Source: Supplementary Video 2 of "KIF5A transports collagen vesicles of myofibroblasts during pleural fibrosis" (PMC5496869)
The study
The authors use primary human pleural mesothelial cells, grown from patients' pleural fluid, to study how collagen-1 (Col-1) is handled inside cells before secretion. They compare cells given TGF-β, which pushes them towards a myofibroblast-like state, with cells given PBS, and examine microtubule motor proteins of the kinesin family.

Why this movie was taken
It is part of the live imaging of Col-1. Cells were transduced with viruses expressing mCherry-Col-1 and GFP-KIF5A (a kinesin) and filmed on a DeltaVision OMX microscope at 37 °C and 5% CO2, 48 hours after transduction. Only the Col-1 channel is shown here, in green as a pseudocolour. It is a single panel showing part of a cell. The movie's legend does not say whether this cell had TGF-β; the related text concerns TGF-β-treated cells, so this is likely but unsure. The printed clock (min:sec) runs from 00:00 to 00:29 over 150 frames, about 0.2 s apart. Scale bar 10 µm.

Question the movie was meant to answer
What shapes and sizes do the Col-1-labelled structures have in this part of the cell, and what, if anything, do they do over half a minute?

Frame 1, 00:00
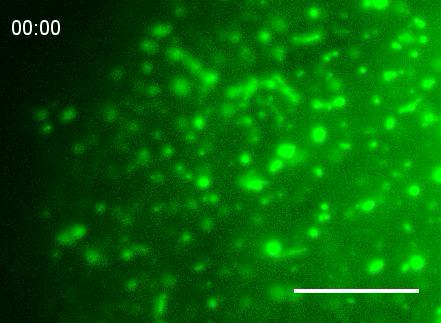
This pleural mesothelial cell is making tagged collagen-1, and the movie probes how the cell packages and moves it before secretion. In collagen-secreting cells generally, procollagen folds in the ER into a stiff rod about 300 nm long, too long for a standard 60–90 nm COPII vesicle (PMC10511052). It passes through the Golgi and leaves in carriers that motors can haul along microtubules. Kinesins such as KIF5A mostly walk toward plus ends, usually at the cell periphery. TGF-β, if this cell received it, would raise collagen output.

At the start, the cell holds Col-1 in many separate compartments of mixed form. Most are round or oval, from about 0.5 µm to 1.5 µm, though blur and saturation enlarge the brightest. Others are rods 2–3 µm long, one large round body adjoins a thin tail, and bent or beaded chains reach about 4–6 µm. The chains could be single tubules or vesicles lined up, perhaps on a shared microtubule. Diffuse signal rises away from the dim edge, probably because the cell thickens toward its body, adding out-of-focus Col-1 and perhaps ER.

mCherry survives acidity, and other cells send some misfolded procollagen to lysosomes (PMC6331724), so some round bodies may be lysosomes rather than secretory carriers. One frame cannot show which structures are moving, or whether the tails are growing.

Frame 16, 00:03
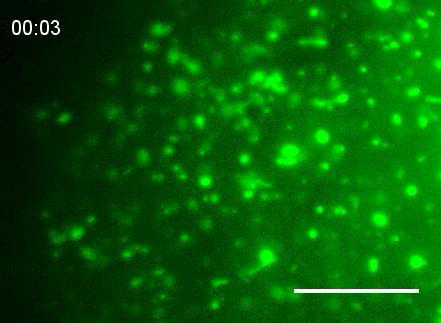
The cell is actively moving some Col-1 carriers while most stay nearly still. A rounded carrier that capped one chain leaves it and runs about 3 µm inward in under 2 s, then slows beside the arched chain. That chain compacts as its arms dim and separate, so at least some chains are probably clusters of distinct carriers, not single tubules.

The "tail" in my first note looks like a separate rod: it slides past the round body toward the dim edge, about 3 µm in 3 s, while the body shifts less than 1 µm. Another short rod, nearer the edge, heads inward at roughly 2–3 µm/s.

These directed runs, far outpacing their neighbours' jitter, fit motors on microtubules. Opposite directions could mean kinesin and dynein, or microtubules of mixed polarity; neither motors nor tracks are shown. An oval carrier also swings against a large round body, but contact is not proof of fusion.

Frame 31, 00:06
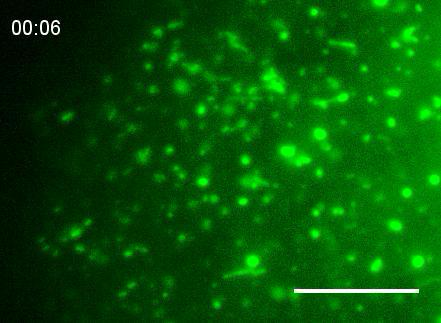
The cell keeps hauling Col-1 carriers in bursts. The straight rod far from the edge barely moves for about 2 s, then travels roughly 2 µm inward in a second at about the same length (just over 2 µm). A pause followed by a run fits a motor engaging a microtubule, though neither is labelled.

The inward-moving rod near the edge reaches the "tail" of the round body, and the two briefly look continuous. A rod about 3.5 µm long then lies across the body's underside, so they may have joined or simply overlapped. Its changing angle to the body supports separate compartments.

Other carriers turn instead of travelling. One oval swings through well over 90° nearly in place while staying elongated, probably a stiff carrier tethered at a point or pulled unevenly. The oval beside the large round body pivots about 1 µm around it but stays distinct, so I see no fusion. A small round carrier also slips free of the spiky cluster, again suggesting that clusters are gatherings of carriers.

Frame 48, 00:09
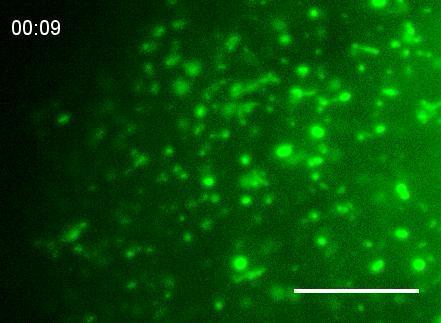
The cell breaks up one Col-1 cluster while bringing other carriers together, so these groupings last only seconds. The bright cluster left by the arched chain comes apart over about 2 s. An oval carrier slips off first, ending roughly 2.5 µm away. A comet-shaped one, with a short tail, then separates inward, leaving a thin strand about 4 µm long that extends toward the edge. Two small round carriers already waiting beside the cluster make up the strand's outer half, so carriers in a row are likelier than one stretched tubule. Pulling by several motors probably explains the break-up.

Deeper in the cell, one large round body runs about 3 µm outward in roughly a second, passing a second body and stopping against its edgeward side. This is fast outward transport of a large compartment, as a kinesin could drive. The pair stays two-lobed while turning, so they have docked or overlapped without visible fusion.

The long rod under the other round body shortens to about 2.5 µm within the first second, while the body drifts about 1 µm outward. This favours overlapping rods over true joining. The straight rod advances over 1 µm, then nearly stalls: another run and pause.

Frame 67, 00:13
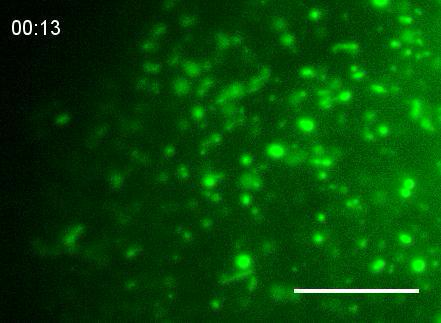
The cell lets neighbouring Col-1 carriers move independently, even when they touch. The "comet" of my last note was probably two carriers: its bright head slides inward past the thin tail, which stays behind as a rod about 1.5 µm long. The head covers nearly 3 µm in just over a second, pauses for a similar time, then runs again and stops beside a small round carrier, about 5 µm from its start.

The straight rod, previously moving inward, now backs outward about 1.5 µm in steps and bends slightly. Reversal could mean opposing motors on one carrier or a switch of track; neither is labelled. The bend suggests a flexible carrier.

The 4 µm strand becomes two segments, favouring carriers in a row, though a tubule could have broken. The rod under the round body briefly lengthens to about 3 µm, then separates into a rod and a short oval. The deeper docked pair rotates with two distinct lobes, so fusion still isn't evident.

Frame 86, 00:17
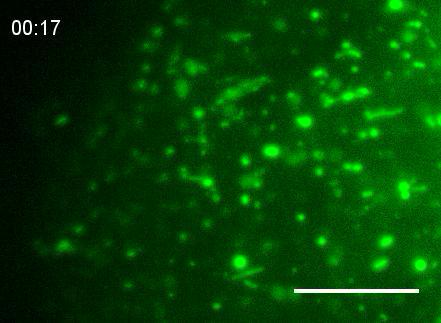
The cell keeps regrouping its Col-1 carriers, and one changes apparent shape as it travels. A bright upright oval deep in the cell, about 1.7 µm long, swings over and moves roughly 2.5 µm outward as a thinner, dimmer rod of about 3 µm, its front end meeting a small round carrier. It may be stretched by a motor pulling against a tether, or be a rod that first stood tilted through the focal plane. So some ovals in my first note could be rods seen obliquely.

Carriers also part and gather. From a touching pair, one oval runs nearly 5 µm inward in about 1.5 s, then stalls, while its partner stays. A small round carrier runs over 4 µm inward to the previously reversing rod, giving a three-lobed group. Another oval slides outward about 1.4 µm into a beaded chain, further evidence that such chains assemble from separate carriers. The deeper docked pair still has two lobes.

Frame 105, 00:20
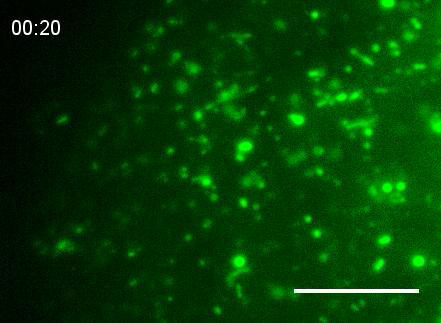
The cell is still running fast, directed transport alongside slower regrouping, and the deeper docked pair now separates. Its two round bodies turn side by side and end with centres about 1.1 µm apart and a dark gap between them, so they had met without evident fusion. In the last second, a short rod trailing on the pair's inner side starts to slip outward beneath them.

An elongated two-lobed carrier makes the longest run so far: about 7 µm inward at roughly 2.5 µm/s, leaving the field. This is within the 0.2–3.1 µm/s measured for ER-to-Golgi carriers elsewhere (PMC4021352) and fits a motor on a microtubule, perhaps dynein, though neither is labelled. A large oval body drifts outward about 2 µm over the whole interval, to a small carrier; crowding or tethering may slow it.

The three-lobed group dissolves as its small round carrier continues inward about 2.5 µm and the rod swings into a straight, tilted position. Beneath the other round body, the rod curves into a hook at nearly the same contour length, with a dark gap between it and a short rod close by, strengthening the case for flexible carriers. The 4–5 µm chain nearer the edge splits into pieces, again favouring grouped carriers, though a tubule could have broken.

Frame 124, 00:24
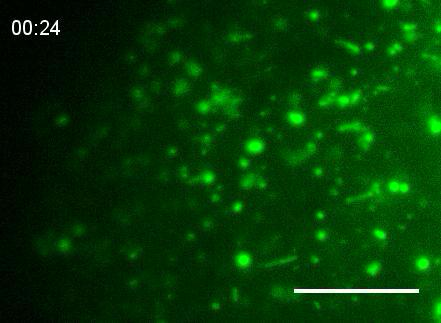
The cell moves two elongated Col-1 carriers out of crowded places, one inward and one outward. The hook beneath the round body straightens into a rod about 3 µm long, which slides inward roughly 3 µm in 2 s and then slows, while a short rod stays behind and the body barely shifts. The hook and the straight rod have similar contour lengths, so the rod was probably bent, although its lower arm briefly overlaps the short rod as it straightens.

The rod slipping beneath the deeper pair continues outward, at first as a dim, curved patch, and reaches a small oval on the pair's edgeward side. A thin, nearly 3 µm rod then stands out there, and its outer tip advances about 0.9 µm within a second. A preformed carrier sliding past the pair is therefore likelier than a tubule drawn out of it, though the rod may also have stretched or tilted into focus. The pair itself touches again yet stays two-lobed, so its separation was temporary; a tether might explain the return.

A small carrier also parts from the large oval body, which shifts about 0.8 µm inward. Blurring near the dim edge makes cluster compaction there uncertain.

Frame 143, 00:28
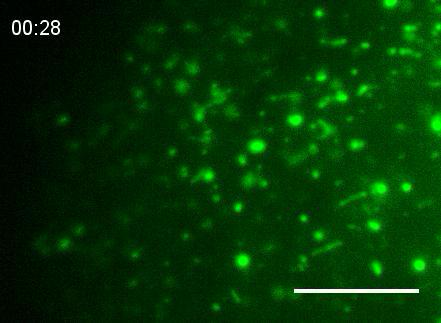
The cell keeps freeing Col-1 carriers from crowded groups and passing them between neighbours. The rod released near the round body slides about 4 µm further inward, briefly arching mid-run before straightening. It arches as its front end passes over a small round carrier, which exaggerates the curve, but the rod itself bends too, again suggesting flexibility. A second rod parts from its bright oval neighbour, moves about 2 µm outward and folds into a compact hook, although overlap could contribute there.

The bright cluster toward the edge thins as a faint strand, nearly 3 µm long, emerges from its inner side. The strand's leading end travels about 4 µm inward in just under 2 s, and its rear end then leaves the cluster as well. Motors drawing out a tubule or hauling a preformed rod could both explain this.

The deeper pair separates to about 2 µm. One body moves outward to the thin rod, making a head with a tail, but a slight gap then reappears, so again there is contact without evident fusion. Many other round bodies barely move, and no carrier visibly releases Col-1 outside the cell.

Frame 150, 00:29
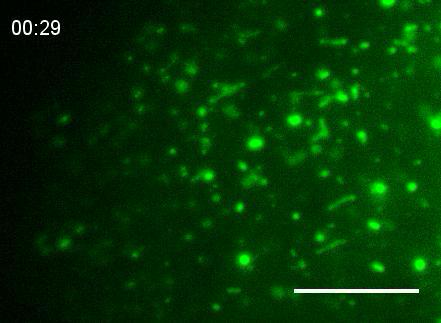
The cell ends the movie still separating carriers that had touched. The rod behind the deeper round body briefly meets it again, then slides about 0.9 µm outward, leaving a clear gap and arching slightly, which supports contact without fusion and a flexible rod.

The faint strand, probably the one drawn from the edgeward cluster, slides roughly 2 µm further inward with both ends advancing. This favours a free, preformed rod over an anchored tubule, and motor transport could account for it. In that cluster, another straight rod about 3 µm long parts from its round neighbour.

Several ovals turn by large angles while barely travelling, and a chevron-shaped group folds upright as a small carrier leaves its outer arm, perhaps through uneven pulling or tethering.

Over half a minute, then, Col-1 occupies round bodies, ovals, rods and transient chains. Some make fast runs in either direction, many stay put, and neither clear fusion nor secretion is visible.

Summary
This pleural mesothelial cell keeps tagged Col-1 in many separate compartments, moving some while holding most nearly still. At 00:00 it contains round bodies, ovals, rods and chains. From 00:00 to 00:03 a rounded carrier leaves a chain and runs about 3 µm inward, while a rod slides outward past a round body. Rods then pause, run and, by 00:13, reverse. A large round body runs about 3 µm outward in a second before 00:09. The longest run, about 8 µm inward at roughly 2.5 µm/s, lasts from about 00:16 to 00:20. Such directed movement fits microtubule motors, probably kinesins and dynein, though neither motors nor tracks are shown.

Groups form and dissolve within seconds. A cluster breaks up between 00:06 and 00:09, and a docked pair of round bodies separates by 00:20, touches again by 00:24 and parts by 00:28. Between about 00:19 and 00:23 a rod slides outward beneath that pair. By 00:29 free rods about 2–3 µm long lie deeper in the cell, one slightly arched. I saw no clear fusion or release outside the cell.

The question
The movie answers this partly. Col-1 occupies round or oval structures about 0.5–1.5 µm across (00:00), with blur enlarging the brightest, and rods usually 2–3 µm long (00:17, 00:24, 00:29), occasionally about 3.5 µm (00:06). Chains reach 4–6 µm, but most that I followed seem to be grouped carriers. Over half a minute, some structures run several micrometres in either direction, pause, turn, bend or change neighbours. Most do not: the typical tracked spot shifts only about 0.3 µm in 3 s, and about one in twenty shifts more than 2 µm. Shapes and movement are clear. Compartment identity, true tubule growth, fusion and secretion are not, because one blurred focal plane confuses overlap with joining and tilt with elongation. The diffuse signal also fades by nearly half, so faint rods that stand out late need not be new. KIF5A dependence and any TGF-β effect cannot be judged.

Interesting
Most of the fast runs I followed go inward, including the 8 µm run. Outward moves were usually slower, such as the rod passing beneath the pair, although one round body moved outward at about 3 µm/s. Col-1 may shuttle or return for degradation, as some misfolded procollagen does elsewhere (PMC6331724), rather than simply head outward. I am unsure: crowding makes a full count unreliable, and microtubule polarity is unknown. Tracking every carrier with labelled plus ends, with and without dynein inhibition, would test this.

Rods travel intact and can bend, as in the hook at 00:20 that straightens before moving off, and the arch at 00:29. They may be flexible tubular carriers holding procollagen lengthwise, or tubules cut from a larger compartment. I am fairly confident they move as units, but not about their origin. Fast volumetric imaging with ER, Golgi and endosome markers, plus correlative electron microscopy, would help.

Round bodies meet rods and each other repeatedly without evident fusion. This could be tethering, lysosomal contact or chance crowding; confidence is low. Lysosome markers, pH-sensitive Col-1 and photoactivation to detect content transfer would distinguish these.

